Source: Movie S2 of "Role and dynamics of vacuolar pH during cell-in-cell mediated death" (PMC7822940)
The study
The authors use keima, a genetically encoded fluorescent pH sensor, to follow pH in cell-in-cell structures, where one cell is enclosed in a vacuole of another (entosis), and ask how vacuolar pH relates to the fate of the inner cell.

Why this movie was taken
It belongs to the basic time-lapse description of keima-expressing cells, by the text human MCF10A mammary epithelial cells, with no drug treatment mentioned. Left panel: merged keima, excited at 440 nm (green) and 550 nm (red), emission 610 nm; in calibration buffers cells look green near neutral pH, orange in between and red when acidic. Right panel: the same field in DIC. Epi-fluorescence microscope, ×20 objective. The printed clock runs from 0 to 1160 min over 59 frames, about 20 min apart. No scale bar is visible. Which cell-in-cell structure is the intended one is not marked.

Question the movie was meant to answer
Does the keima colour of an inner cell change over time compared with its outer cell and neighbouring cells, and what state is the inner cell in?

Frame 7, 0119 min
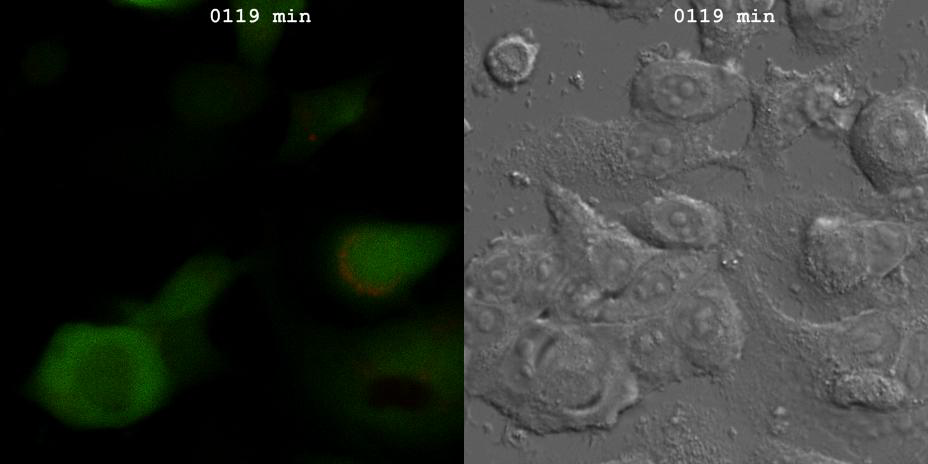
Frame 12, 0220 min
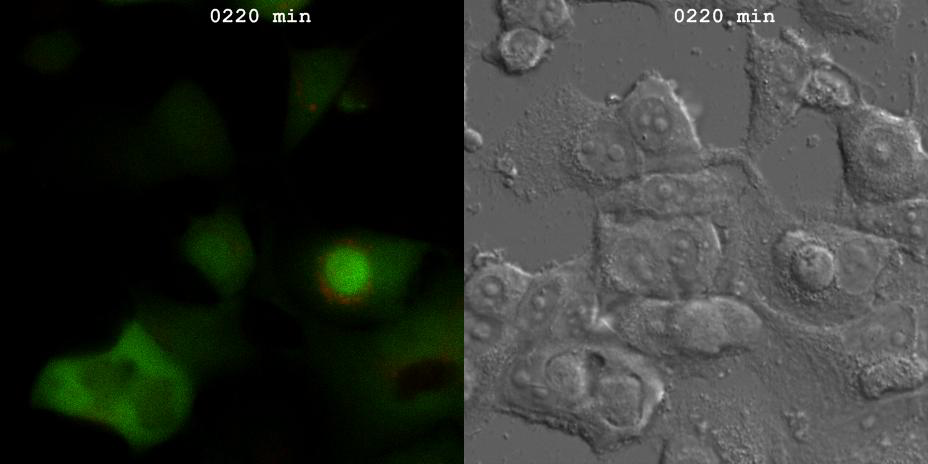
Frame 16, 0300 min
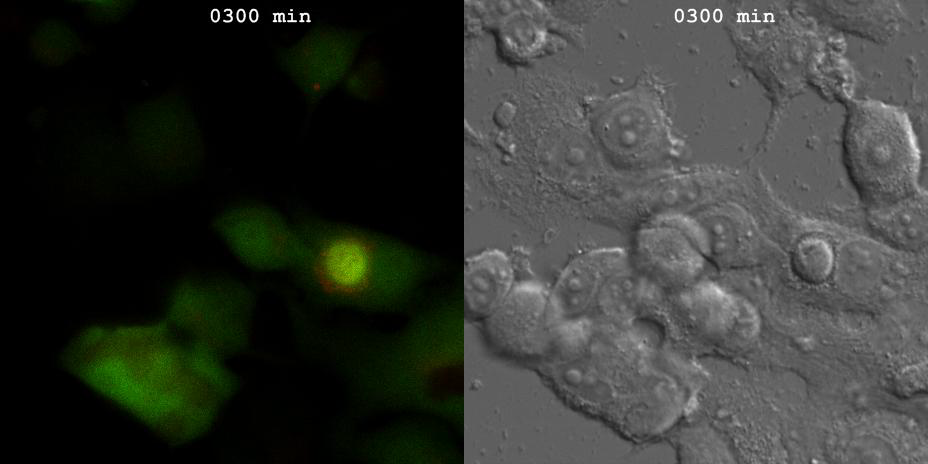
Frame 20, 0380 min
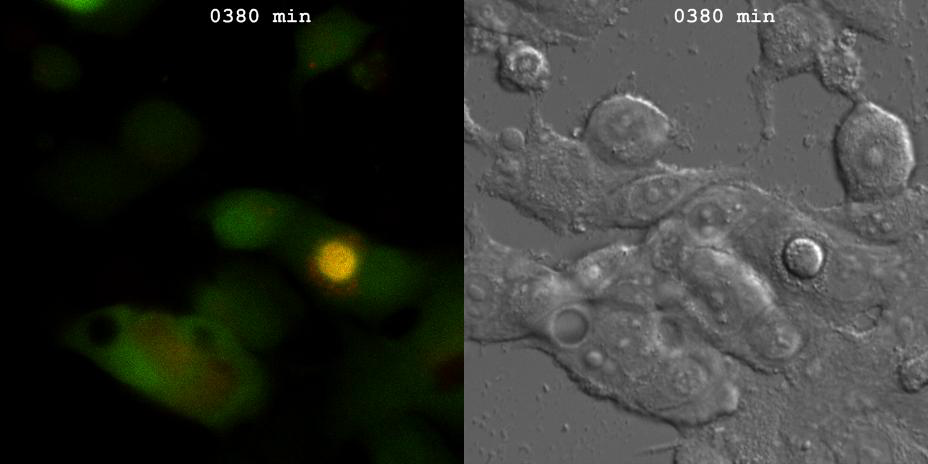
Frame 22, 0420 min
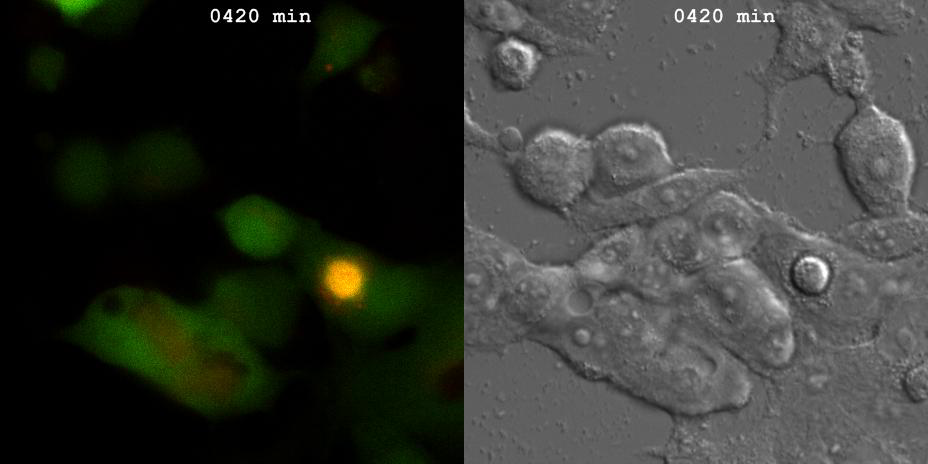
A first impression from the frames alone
An inner cell divides inside its vacuole, and both daughters later acidify together. Seen: a plate-like structure at 139 min, a furrow by 179 min and two rounded bodies by 199-220 min inside the vacuole. Two side-by-side regions then lean acidic from about 340 min and become strongly acidic and granular by 580 min. Known: inner-cell division has been reported as uncommon. Inference: the cell was alive and cycling while enclosed, yet about two hours after division both daughters began to acidify in step. A shared vacuole, a shared maturation signal or mitosis itself may set this timing. It is an unusual case because one pair of sisters shows whether fate is set by the cell or by the compartment.

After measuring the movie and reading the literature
Engulfed cell divides; both daughters acidify together
In one movie, a living breast cancer cell trapped inside another cell divided there, and its two daughters later turned acidic and granular at nearly the same time; why they did so together was not tested.

The tests that would explain this event could not be run: there is no membrane or LC3 marker, no optical sections, no measured blur, and no host with two unrelated inner cells to compare. What follows rests on one dividing cell and one sister pair.

The enclosed cell sits in a vacuole beside a displaced host nucleus, shows a plate at 139 min, a cleavage at 179 min and two round bodies by 199-220 min. In fluorescence, one dim disc inside a bright host becomes two. A neighbour divides in the same frames and gives the expected look of mitosis.

Both bodies then acidify. DIC outlines are lost from 240 to 320 min, but ratio maps keep two areas in view. Relative to the host, red/green is 1.27 +/- 0.07 before division, about 1.5 at 260 min, 2 at 340, 4 at 500 and about 12 at 580 in both. They cross each level within 23 min of each other, about one frame. The rise is first clear about 80 min after cleavage, somewhat earlier than the first reader wrote, though one early baseline frame overlaps the first values. The agreement is not perfect: the pair differs by about 20% at 380 and 420 min, and after about 540 min the red areas merge and say little. The enclosed cell in the other host turns orange briefly and recovers, so the field as a whole did not change.

Why together? I prefer a shared compartment: the two corpses end in one oval outline with a thin septum. But one vacuole cannot be told from two, and a shared inherited state or optical blur remains possible. Division as the trigger looks less likely: in Movie S6 an inner cell probably divides near 260-320 min, yet the pair stays mostly green for about eight hours and appears to flatten into the monolayer. That case was judged by eye in a different construct. Counting it, acid death followed one of two inner divisions.

The paper reports inner-cell acidification and death, and Fig. S3B shows this two-lobed body as a dead inner cell, apparently starting after the division. A text search found no mention of division. The supplement gives MCF7 as the line. A review credits earlier work with inner-cell division in 9% of MCF7 and 0.8% of MCF10A cases, so division inside a host is known. What is left as new is pH followed in one sister pair afterwards: a modest addition, with its cause open.

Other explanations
1. Mitosis sets off acidification (about 12%). For: rise about 80 min after cleavage. Against: probable S6 daughters stay mostly green for about 8 h; single inner cells acidify without a division seen. Different construct, so not decisive.
2. Shared inherited state, vacuoles maturing independently (about 20%). Lag is at or below sampling, so not excluded.
3. Optical mixing exaggerates synchrony (about 18% as main cause). Against: separate ratio maxima at f20-25. Not measured directly.
4. Red areas are host lysosomes or another inner cell (about 8%). Against: diffuse whole-body signal, continuous two-area trace, granular corpses in the same outlines. The DIC gap at f13-17 leaves doubt.
5. The divider lay above or below the host (about 5%). Against: complete keima ring, vacuole rim, displaced host nucleus.
6. Display scaling or field-wide change: not supported, by host and second-pair controls.
Identity rivals (4, 5) and synchrony rivals (1-3) are separate questions, so the figures do not sum to 100%.

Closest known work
Nearest: PMC10907354 (passages read). It reports from Overholtzer et al. that internalised cells divide within the host in 9% of MCF7 and 0.8% of MCF10A. Same: division inside a host, same line. Left as new: pH followed in one sister pair after such a division.
PMC5505699 (passages read): mitosis drives entry, one or both daughters may enter the same or different hosts, most inner cells die. Differs: division accompanies entry; no pH or sister timing in passages read.
PMC7822940 (source, read in part): same acidification and death; division not described.
PMC5624876 (passages read): entosis stages in MCF7; no inner division found with my search words.
PMC10418304 (passages read): a vital form of entosis; no daughters tracked in passages read.
Overholtzer 2007 itself was not opened and may contain more on daughters.

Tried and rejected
Saturation, frozen frames and display drift as causes. Field-wide acidification (second inner cell recovers). Host nucleus mistaken for the inner cell (it stays visible at left). Mitosis as a sufficient trigger: weakened by S6, not rejected. Searches on inner division, mitosis and entosis, mitotic offspring, vital entosis and sister fate gave no sister-pair pH report; open-access coverage only.

